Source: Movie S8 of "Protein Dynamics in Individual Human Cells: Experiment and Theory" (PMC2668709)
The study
The authors use time-lapse microscopy of human H1299 non-small cell lung cancer cell clones, each with one protein tagged at its own chromosomal locus, to measure protein levels in single cells over time and compare them with simple mathematical models. Three proteins are followed: PRC1, YB1 and anillin (ANLN).

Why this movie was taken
It is the raw yellow fluorescence record of the ANLN clone. ANLN is an actin-bundling protein with a role in cytokinesis. EYFP is inserted as an internal exon in one allele, so brightness reports tagged ANLN under its native regulation. The cells also carry red mCherry tags for segmentation, not shown here. Single panel, widefield, 20× objective, incubated cells; no drug treatment is mentioned. The caption gives 1 frame per 20 min and 46 h in total, but the file has about 275 frames, which does not fit both values, so the true frame interval is uncertain. No printed clock or scale bar.

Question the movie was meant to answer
Where in the cell is tagged ANLN found, and does its amount or location change over time in individual cells?

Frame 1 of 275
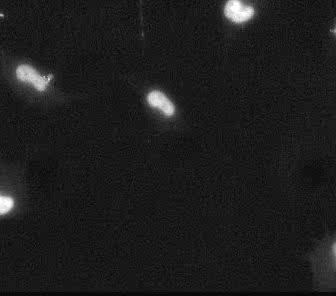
These H1299 lung cancer cells are all in interphase where they can be judged, and they hold most of their tagged anillin (ANLN) inside the nucleus. The EYFP signal fills compact, oval to notched bodies of nuclear size, while the surrounding cytoplasm gives only a faint haze, part of which may be out-of-focus light in widefield.

Anillin is a scaffold that binds actin, myosin II and septins, and it works with RhoA to organise the contractile ring. Other work shows that interphase cells import it into the nucleus, which keeps it away from the cortex. When the nuclear envelope breaks down, it is released to the cortex, then gathers at the furrow and midbody. The ubiquitin ligase APC/C-Cdh1 promotes its destruction as cells leave mitosis, so its level normally is low in G1 and climbs toward the next division.

Because EYFP sits within the native gene, the movie can follow both amount and location through this cycle. No cell here is rounded or carries a cortical ring or furrow. The nuclei already differ in brightness, the notched one being among the strongest, which probably reflects different cell-cycle positions in an unsynchronised population, though cell-to-cell variation in expression could also contribute.

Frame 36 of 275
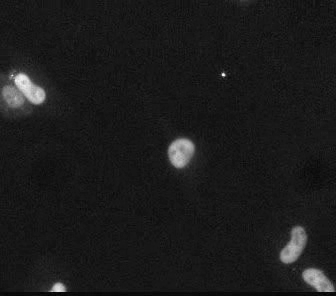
One cell almost certainly divides and sheds much of its anillin, while its neighbours stay in interphase with the protein in their nuclei. The brightest cell, at the edge of the field, keeps a packed nucleus through frame 17, although its cytoplasm has already drawn in. At frame 18 the nucleus is gone: ANLN fills the cell and lines a curved stretch of margin, and at frame 19 it is a rounded, bright body. From frame 22 a dimmer cell occupies that place. By frames 28–30 its signal spreads into the cytoplasm, and a beaded strand, probably an intercellular bridge, leads to a second faint patch, probably its sister. By frame 36 a faint nucleus, probably this cell's, lies against a brighter interphase one.

Sharing between two daughters lowers the amount per cell, and APC/C-Cdh1 degradation would lower it further while the re-formed nucleus imports what remains. The furrow was not seen, so division is inferred.

The central nucleus becomes rounder and about a fifth broader, with dark patches that are probably nucleoli excluding ANLN. Its mean brightness slips while its total signal hardly changes until about frame 25, which fits flattening; other nuclei shift and bend as their cells migrate.

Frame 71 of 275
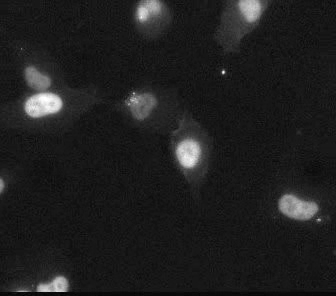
The central cell and the bright cell on the left are accumulating anillin, probably as they progress through S and G2 toward division. Both nuclei brighten gradually, and by frame 71 the surrounding cytoplasm glows enough to outline a spindle-shaped central cell. The dim nucleus beside the left cell stays faint, so a general gain in exposure is unlikely. Its persistently low level fits a G1 daughter with APC/C-Cdh1 active, and modestly supports the earlier inference of division.

The cytoplasmic rise could mean that synthesis outpaces nuclear import, or simply that a small cytoplasmic fraction becomes visible as total protein grows. Both nuclei remain intact, with no cortical ring, so this is not mitotic release.

Motile cells also enter from above. One, trailing a thin tail at frame 65, has a dim nucleus capped by bright puncta. These are probably lysosomes or autofluorescent vesicles, although clustered anillin cannot be excluded. Another incomer has clear cytoplasmic signal around a bright nucleus, showing that the nuclear-to-cytoplasmic balance varies between cells.

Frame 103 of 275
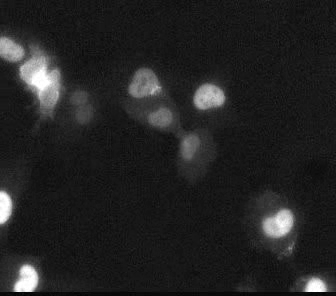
Two cells now divide in turn, and anillin (ANLN) moves from nucleus to cortex to the cleavage site, confirming the earlier prediction that these bright cells were nearing division. The central cell still has a nucleus at frame 76, with fine ANLN lines already on its margin. Release comes at frame 77, a bright rim surrounds an even interior at frame 78, and an equatorial band appears at frame 81. By frame 82 a spot joins two daughters. Total signal barely changes from frame 76 to the furrow, so existing protein relocates; no burst of synthesis is needed.

The left cell keeps its nucleus to frame 97. At frame 98 ANLN fills it and its spiky margin, probably retraction fibres, and by frame 102 an intense band joins its daughters. Nuclear envelope breakdown would free ANLN to bind the cortex, where RhoA then focuses it.

The central daughters receive nearly equal shares and regain nuclear ANLN by about frames 88–92. Their combined signal then falls by over a quarter by frame 102, which sharing cannot explain. Degradation probably contributes, since anillin is a known APC/C substrate (cited in PMC5230765). A neighbour that crawled in rounded is binucleate in transmitted light; it flattens and loses about half its signal without dividing. The lower-right cell brightens in interphase.

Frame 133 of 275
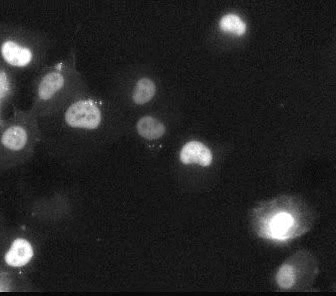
The left pair of daughters leaves mitosis and returns anillin (ANLN) from the division site to the nucleus. The intense patch at frame 103 gives way by frame 108 to two spreading cells with diffuse signal and frilly margins. Distinct nuclei glow by frame 113, and the cytoplasm then clears gradually through frame 133. Nuclear import explains the relocation, but the nuclei do not brighten as the cytoplasm fades, so protein is probably also being lost, consistent with APC/C-Cdh1 degradation.

The older central daughters lose their connecting strand by frame 113, suggesting separation, although a thin bridge could persist unseen. Their nuclei stay dim, brightening slightly by frame 133, perhaps as accumulation resumes.

The lower-right cell gains strong nuclear and cytoplasmic ANLN but has not visibly divided; its still-bright, compact nucleus suggests G2 or approaching mitosis. Perinuclear puncta now accompany several interphase nuclei and travel with one migrating cell, which favours vesicles over a division structure.

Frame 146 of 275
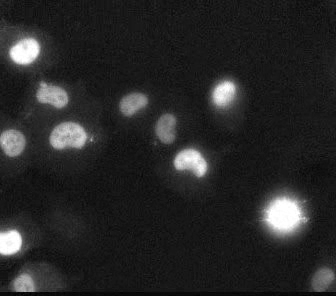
The lower-right cell enters mitosis, as its high anillin (ANLN) level suggested it would. Its nucleus is still distinct at frame 137, when the protein also brightens along parts of the cell margin. The cell then draws in and its nuclear outline blurs by frame 142. At frame 143 the nucleus is gone and ANLN fills a spiky body, and by frame 144 it is a compact, intensely bright ball with fine spikes, probably retraction fibres still gripping the substrate.

Nuclear envelope breakdown would release the stored ANLN just as the actomyosin cortex stiffens and rounds the cell. Rounding also stacks more protein along the light path, so the jump in brightness need not mean a burst of synthesis. Glare hides any cortical ring, and no furrow is visible yet, so the cell is probably before anaphase.

The daughters on the left finish clearing their cytoplasm and keep moderate nuclear ANLN. The central daughters are still dimmer than their neighbours, but their nuclei are now about half again as bright as at their low near frames 114–120. Sharper focus may explain part of this; otherwise they have begun to re-accumulate the protein. The upper-right cell migrates inward, its nucleus trailing behind faint cytoplasm.

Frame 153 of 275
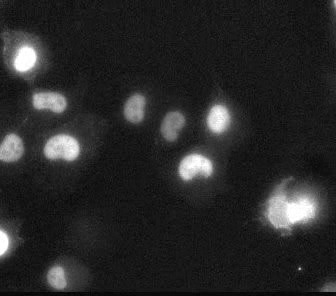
The lower-right cell completes its division, and its anillin (ANLN) concentrates where the two daughters meet. It stays a saturated ball through frame 149, consistent with waiting in mitosis before anaphase. At frame 150, about seven frames after it lost its nucleus, ANLN is already gathered in a broad, pinched equatorial zone between dimmer poles, and by frame 151 two ragged, spreading daughters flank one intense patch. Anaphase onset and the start of furrowing therefore fit within about one frame interval, much faster than the preceding rise in ANLN. RhoA probably recruits cortical ANLN there to link actin, myosin and septins as the ring closes.

The outer daughter stretches away at frames 151–152, but at frame 153 it has pulled back against its sister and become compact and very bright. Recoil, perhaps through the connecting bridge, and greater cell thickness explain this better than new synthesis. The other daughter has a greyer oval inside a brighter rim, probably a re-forming nucleus that has not yet imported ANLN.

The upper-left cell keeps a bright nucleus while its cytoplasm and margin become clearer, suggesting it may be approaching mitosis. The central daughters continue their slow nuclear rise.

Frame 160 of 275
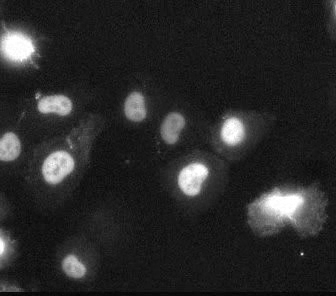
The upper-left cell enters mitosis, as its bright nucleus and clearer margin suggested. It draws in its cytoplasm through frame 155 and no longer shows a separate nucleus by frame 158, when a round body has a brighter rim around a slightly greyer centre. This fits anillin (ANLN) released at nuclear envelope breakdown and loading onto the cortex, perhaps with chromosomes excluding it centrally. By frame 160 it is a saturated, spiky ball with no furrow, so it is probably before anaphase.

The lower-right daughters spread again: the compact one relaxes by frame 155, and by frame 160 both extend broad, ragged lamellae around a shared bright zone. A cleft with a fine streak separates them, perhaps ANLN near the bridge. No distinct nuclei are resolved, which weakens my earlier reading of the grey oval as a re-forming nucleus.

Several interphase cells show clearer cytoplasm and nucleoli, but sharper focus could explain this.

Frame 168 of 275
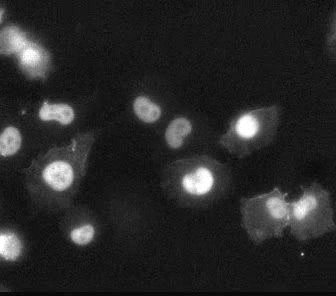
The lower-right daughters now finish leaving mitosis by moving anillin (ANLN) back into rebuilt nuclei. At frame 161 they still share one bright bar; by frames 162–163 it has resolved into two nuclear bodies, so the bright zone I linked to the division site at frame 160 probably included closely apposed, re-forming nuclei. The cells flatten and draw apart while both nuclei dim. Cytoplasmic ANLN remains, with fine bright edges where the sisters meet. Thinning lowers the apparent signal, but APC/C-Cdh1 degradation probably adds to the loss.

The upper-left cell divides between frames 162 and 163, about five frames after losing its nucleus, when its round ball becomes two lobes with the strongest signal where they meet. By frame 168 the daughters lengthen and dim, and the brightest region lies inside one of them, perhaps a nucleus beginning to import ANLN. A further cell, partly cut off at the left edge below, has rounded into a bright ball by frame 164 and is still in mitosis at frame 168.

The upper-right cell and the notched-nucleus cell below it hold brighter nuclei, with clearer cytoplasm and margins. They are probably in late G2, although neither has rounded.

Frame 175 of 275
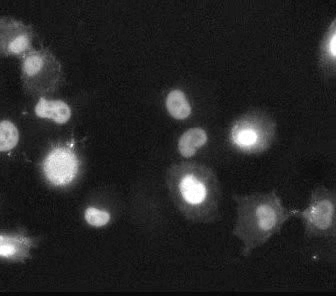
The left-hand interphase cell enters mitosis, and its rounding begins before it releases its nuclear anillin (ANLN). It pulls in its cytoplasm by frame 170 and still shows a distinct nucleus at frame 171. At frame 172 the nucleus is gone and ANLN fills the cell and beads its margin; by frame 173 it is a bright sphere with punctate fibres left on the substrate. In HeLa cells, Ect2 leaving the prophase nucleus activates RhoA and starts rounding several minutes before nuclear envelope breakdown (PMC3763371), which could explain this order. No furrow is visible. The rounded cell at the left edge cleaves between frames 169 and 171, and one daughter then spreads into view.

The two cells I judged late G2 have not followed yet. The upper-right one becomes rounder with a hazier cytoplasm, but its bright nucleus persists, so it may be in prophase or simply out of focus. The notched nucleus only changes shape.

The lower-right daughters crawl apart, stretching a thin bridge with a speckled ANLN signal midway by frames 174–175. This supports the fine streak seen earlier as a midbody region, so abscission is probably incomplete. The upper-left daughters now show separate nuclei while their cytoplasm dims, repeating mitotic exit.

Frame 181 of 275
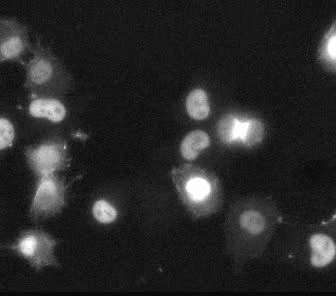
Two cells now show how anillin (ANLN) gathers at the division plane. In the left cell, ANLN still fills the ball at frame 175, then forms an equatorial band with dimmer poles at frame 176. By frame 177 the waist has pinched in, leaving a bright spot between the daughters. Such rapid change points to redistribution of existing protein, probably onto a RhoA-marked equatorial cortex where it links actin, myosin and septins. The spot fades by frame 180 as the daughters pull apart, still joined by a narrow neck.

The upper-right cell's nucleus blurs at frame 177 and is gone by frame 178, when ANLN lines the margin. This supports my prophase reading over poor focus. It rounds up, then forms its own band and shallow furrow by frame 181, about three frames after release.

The notched-nucleus cell still holds its ANLN in the nucleus, so high abundance alone does not trigger cortical recruitment. The lower-right sister on view dims further; its speckled thread persists, so abscission remains unconfirmed.

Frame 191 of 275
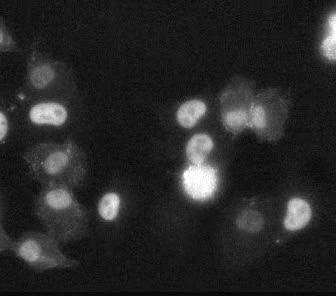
The notched-nucleus cell finally enters mitosis, supporting the view that nuclear breakdown, not abundance alone, sets when most of its anillin (ANLN) reaches the cortex. By frame 184 it draws in its cytoplasm and gains fine marginal streaks while the nucleus persists, so some cortical recruitment probably precedes full release. The nucleus is still bright at frame 187 and gone at frame 188, leaving ANLN through the interior and strongest along a jagged margin. Such a fast switch fits redistribution, probably onto RhoA-activated actomyosin cortex. The cell then rounds into a saturated ball by frame 191, with no furrow visible.

The upper-right cell finishes cleaving: its furrow narrows to a bright spot at frames 182–184, then its daughters spread and separate nuclei become clear by frame 191. The left daughters show nuclei by frame 183 and clear their cytoplasm, again fitting re-import plus loss. The lower-right daughter keeps dimming, and the ANLN in its thread fades to isolated puncta. Transmitted light still shows a thin strand running from this daughter to about frame 190, so losing the signal need not mean abscission.

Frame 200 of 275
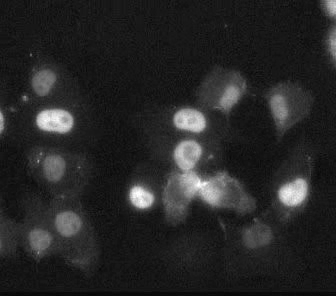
The notched-nucleus cell divides, and its anillin (ANLN) ends up concentrated where the two daughters meet. The saturated ball of frame 191 has become two ragged lobes flanking one intense patch by frame 193, so anaphase and furrowing again fit within about two frames. Spreading is slower: broad lamellae extend by frames 197–200, and the glare resolves into a small junctional spot, probably the midbody region, with a diffuse bright zone in each daughter. Those zones may be re-forming nuclei importing ANLN, but thick central cytoplasm could look similar.

The upper-right daughters crawl apart after frame 195, their nuclei lagging toward the former division site. A faint speck between them at frame 200 may mark a stretched bridge. The left-hand daughters lose both cytoplasmic and nuclear signal, which import alone cannot explain; this favours continued degradation, probably by APC/C-Cdh1.

The lower-right interphase cell shows clearer cytoplasm around its intact, bright nucleus, suggesting late G2.

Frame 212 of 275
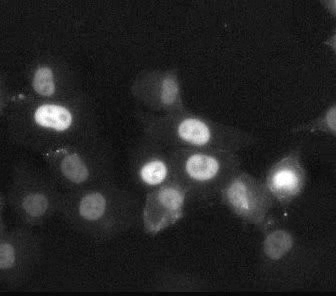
The daughters of the notched-nucleus cell finish rebuilding their nuclei and stretch the bridge between them, and the anillin (ANLN)-rich midbody is drawn up against one of them. By frames 202–204 a distinct nucleus glows in each, so the diffuse zones at frame 200 were probably re-forming nuclei. As the cells crawl apart, ANLN puncta mark a thin bridge. One bright spot, probably the midbody, dominates at frame 206, reaches the right-hand daughter's edge by frame 208 and overlaps that cell by frame 210. A thin strand still leads across the gap in transmitted light at frame 212, so the midbody has probably shifted as the bridge slid or shortened on one side; severing has not been shown. Signal falls in both nuclei and cytoplasm, consistent with degradation adding to re-import.

The lower-right cell is entering mitosis, as expected of late G2. It draws in its cytoplasm from about frame 206, and by frame 212 its bright core has lost a crisp edge within a glowing, compact cell. Nuclear breakdown may be starting, although rounding out of focus could also blur the nucleus.

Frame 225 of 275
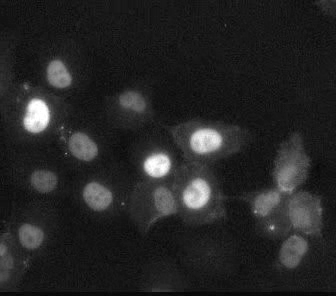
The lower-right cell goes through mitosis, and its anillin (ANLN) passes from nucleus to cortex to division site. Its bright core lasts through frame 213, and at frame 214 it is gone: ANLN lies evenly through the interior and most strongly along an arc of margin. The cell is a ball at frame 216, shows an intense equatorial band at frame 218, and by frame 219 two daughters flank a bright spot, probably the late furrow or midbody. The spot weakens by frame 221 as the daughters crawl apart around an interphase neighbour, leaving a small bright edge on the upper one. Both daughters dim as they spread; thinning contributes, and degradation probably does too. Neither shows a sharply defined nucleus yet.

The previous pair also loses cytoplasmic ANLN. Puncta persist beside the right-hand sister, but I can no longer tell a midbody remnant from vesicles.

Two central cells keep bright nuclei while their cytoplasm becomes clearer, suggesting late G2; neither has rounded. They are the sisters born at the frame 81 furrow, whose nuclear signal has climbed to about two and a half times its low near frame 120. One cell cycle has thus rebuilt most of the ANLN lost after division.

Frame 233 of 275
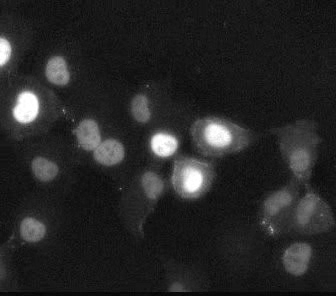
The two central sisters I judged late G2 begin rounding while most of their anillin (ANLN) is still in the nucleus. The lower one pulls in its spread cytoplasm from about frame 228, and by frames 230–233 fine ANLN lines mark its margin around a compact, glowing body. The upper one follows by frames 232–233. This repeats the order seen earlier: contraction and some cortical loading precede bulk release. Early RhoA activation probably recruits the cytoplasmic pool, though cell thickening also raises the signal. Blurred nuclear edges may reflect prophase or rounding out of focus. Their bright neighbour keeps a crisp nucleus and almost no cytoplasmic signal, so nuclear abundance alone again does not predict entry.

The sisters born from the left-hand division at frame 176 become one binucleate cell. Transmitted light shows a clear boundary between them at frame 225 and none at frame 227; from frame 229 their two ANLN-filled nuclei slide together within one outline. Late regression of an unsevered bridge is a likely cause, although fusion of separated sisters is possible.

The lower-right daughters re-form nuclei: each gains a distinct, dim ANLN-filled nucleus by frame 233 as cytoplasm fades, consistent with import plus degradation. Strands near their division site may be a bridge or retraction fibres.

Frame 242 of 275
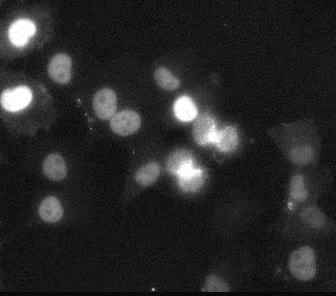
The two central sisters complete the switch from nucleus to cortex to division plane, and anillin (ANLN) concentrates at both equators together. Although the lower cell began rounding first, the upper one loses its nucleus first: it still has a bright core at frame 236, but by frame 237 ANLN fills the cell and lines a jagged margin. The lower cell keeps an off-centre bright core at frame 237 and releases it by frame 238. The start of rounding therefore does not strictly time nuclear breakdown.

At frame 241 the lower ball is still nearly even, while the upper is becoming uneven. By frame 242 both are pinched, with intense equatorial patches and dimmer poles. This fits rapid redistribution of existing ANLN, probably to RhoA-rich cortex during anaphase, four to five frames after release.

Their mother cleaved at frame 81, so both sisters have run a cycle of about 160 frames, ending within one frame of each other. Their total ANLN roughly quadrupled between frames 126 and 235, to slightly more than their mother held. Their bright neighbour stays in interphase beside them, so a clock shared by sisters explains entry better than ANLN level. The left-hand bright cell shows clearer, ragged cytoplasm around an intact nucleus, possibly late G2.

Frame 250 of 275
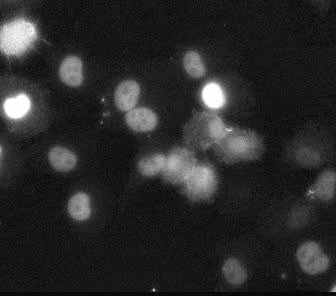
The two central pairs are finishing cytokinesis, and anillin (ANLN) leaves the broad division zone for a small remnant and, at least in the upper pair, a new nucleus. Their equatorial patches shrink to compact spots between the sisters by frames 246–247, as expected when the closing ring gives way to a midbody. The upper pair, which released its nucleus first, is ahead: by frames 249–250 one sister has a distinct nucleus beside the division site, and a short bright streak, perhaps the bridge region, remains between the sisters. The lower sisters show only diffuse central brightening, which could be nuclear import or cell thickness.

The upper-left cell enters mitosis quickly. Its nucleus is intact at frame 247, but by frame 249 ANLN fills the contracted cell and studs its margin, with retraction-like fibres. No furrow is visible. The bright cell below it, which I flagged as possible late G2, still keeps its nucleus, as does the bright central neighbour.

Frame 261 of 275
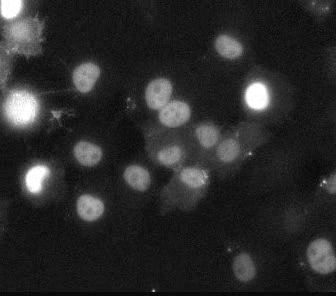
The left-hand bright cell that I flagged as late G2 finally enters mitosis, while the two central pairs return anillin (ANLN) to new nuclei. The left cell keeps a distinct nucleus through frame 256, but at frame 257 ANLN fills the cell and outlines a spiky, contracting margin. By frame 259 it is a ball, leaving a branched, ANLN-bearing fragment on the substrate, perhaps retraction fibres or an adhesion remnant. No furrow is visible. This cell is a daughter of the frame 102 division, and it loses its nucleus 159 frames after its mother did, almost the same interval as in the central sisters.

The upper-left cell divides between frames 252 and 253, with an intense spot at the junction. Its daughters then spread and dim, and a diffuse bright centre in one may be an early nucleus.

The lower central sisters show clear nuclei by frame 254, so their earlier diffuse brightening was probably nuclear import. A thin streak between them fades after frame 255. In both pairs cytoplasm and nuclei dim together, favouring APC/C-Cdh1 degradation alongside import. Bright puncta remain near some daughters, perhaps midbody remnants or vesicles.

The bright central neighbour still has not entered mitosis.

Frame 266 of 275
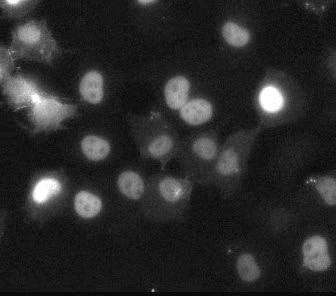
The left-hand cell divides, and its anillin (ANLN) condenses from a ball-wide signal to the division plane and then to a small junctional spot. It is still round at frame 261, but at frame 262 it has elongated, with its strongest signal across the middle, and a waist is clear at frame 263, about five to six frames after nuclear release. Its mother formed her band at frame 102, so this cycle too lasted about 160 frames. By frames 265–266 a compact spot joins two spreading daughters, as expected when a closing ring gives way to a midbody. One daughter spreads over the branched fragment, which may be an anchored adhesion remnant that guides respreading, as retraction fibres do in other cells.

The visible upper-left daughter now has a distinct ANLN-filled nucleus, confirming that its bright centre was an early nucleus. The central sisters keep dim nuclei as they flatten and crawl.

The two brightest interphase cells retain compact nuclei with only faint cytoplasm, so neither has entered mitosis.

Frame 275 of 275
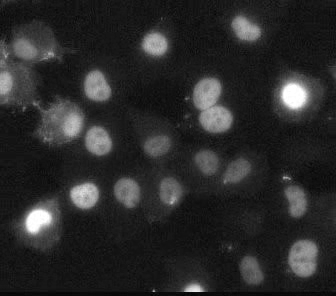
The last pair to divide, on the left, leaves mitosis and returns anillin (ANLN) to rebuilt nuclei. Their junctional spot weakens at frame 267 and is gone by frame 269 as the sisters pull apart. The right-hand sister contracts around a diffuse bright centre, which sharpens into a nucleus by frames 273–275, eleven to thirteen frames after the furrow began; the other also shows a nucleus by frame 275. Puncta remaining between them may be bridge or adhesion remnants, so abscission is unproven.

In the older central daughters, cytoplasm and nuclei keep dimming together, with nuclear signal down about a fifth since frame 266. This again favours loss, probably through APC/C-Cdh1, over import alone. The cell formed when the earlier left-hand sisters merged still holds its two ANLN-filled nuclei side by side. An interphase nucleus beside the lower-left bright cell brightens modestly, perhaps resuming accumulation.

The two brightest cells end the movie with intact nuclei, the lower-left one bending as its cell migrates. High ANLN may mark late interphase, but it does not time mitotic entry. Across the movie, slow changes set its amount, while rapid mitotic switches set its location.

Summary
H1299 cells store tagged anillin (ANLN) in the nucleus during interphase and release it to the cell cortex at mitosis. Times are in frames because the stated values conflict, but 46 h over 275 frames implies about 10 min each. Three cells complete a full cycle in view, each about 160 frames: near 27 h at 10 min, or 53 h at the stated 20. H1299 clones elsewhere average 21 ± 4 h (PMC3492413), so 10 min is likelier.

Asynchronous divisions run from one inferred near frames 18–24 to a clear series between frames 76 and 266. Dividing cells draw in, lose the nuclear boundary within about one frame and round up. ANLN then gathers at the equator three to seven frames after release and shrinks to a junctional spot (frames 77–82, 176–181, 237–247). Known biology suggests that RhoA recruits it there to link actin, myosin and septins. Daughters re-form ANLN-containing nuclei while their cytoplasm clears. By frame 275 most cells are in interphase, two with very bright nuclei.

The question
ANLN is mainly nuclear in interphase (frames 1, 146), spreads through the cell and along its margin after nuclear release (frames 188, 237), concentrates at the division plane (frames 181, 242) and returns to daughter nuclei (frames 254, 275).

Its amount changes too. In the central cell, total signal stays nearly constant from frame 76 through the furrow at frame 81, so location changes without new protein. The daughters split it almost equally, their combined signal then falls by about 40% by frames 110–126, and each rises roughly fourfold by frame 235. A binucleate cell also loses most of its signal without dividing (frames 71–149). Loss beyond sharing is therefore supported; APC/C-Cdh1 degradation is the probable cause but is not shown. Saturation, defocus, spreading and the unknown display scale limit these as estimates.

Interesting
1. Contraction and marginal ANLN precede bulk nuclear release in several cells (frames 75–76, 156–157, 184–187, 230–236). Early RhoA activity may recruit a cytoplasmic pool, which other interphase cells also hold (PMC12404997). I am fairly confident of the order, less of true cortical loading, because thickening also brightens cells. Confocal imaging with membrane, nuclear-envelope and RhoA reporters, plus Ect2 depletion, would test it.

2. Sisters keep time together, whatever their neighbours' ANLN level. The pair born at frame 81 releases ANLN at frames 237–238, while an equally bright neighbour stays in interphase to the end. Inherited timing may set entry and ANLN accumulation may run separately. Confidence is moderate, with only one complete pair. More tracked sisters, an unsaturated ANLN signal and a CDK1 reporter would test it.

3. Sisters from the division at frame 176 become one binucleate cell at frames 225–229, about 50 frames after their furrow. Transmitted light shows their boundary disappear, so I am confident of the merging but not of its cause. An unsevered bridge may have regressed. Membrane and ESCRT-III markers would distinguish this from fusion, and comparison with untagged cells would show whether the tag impairs abscission.

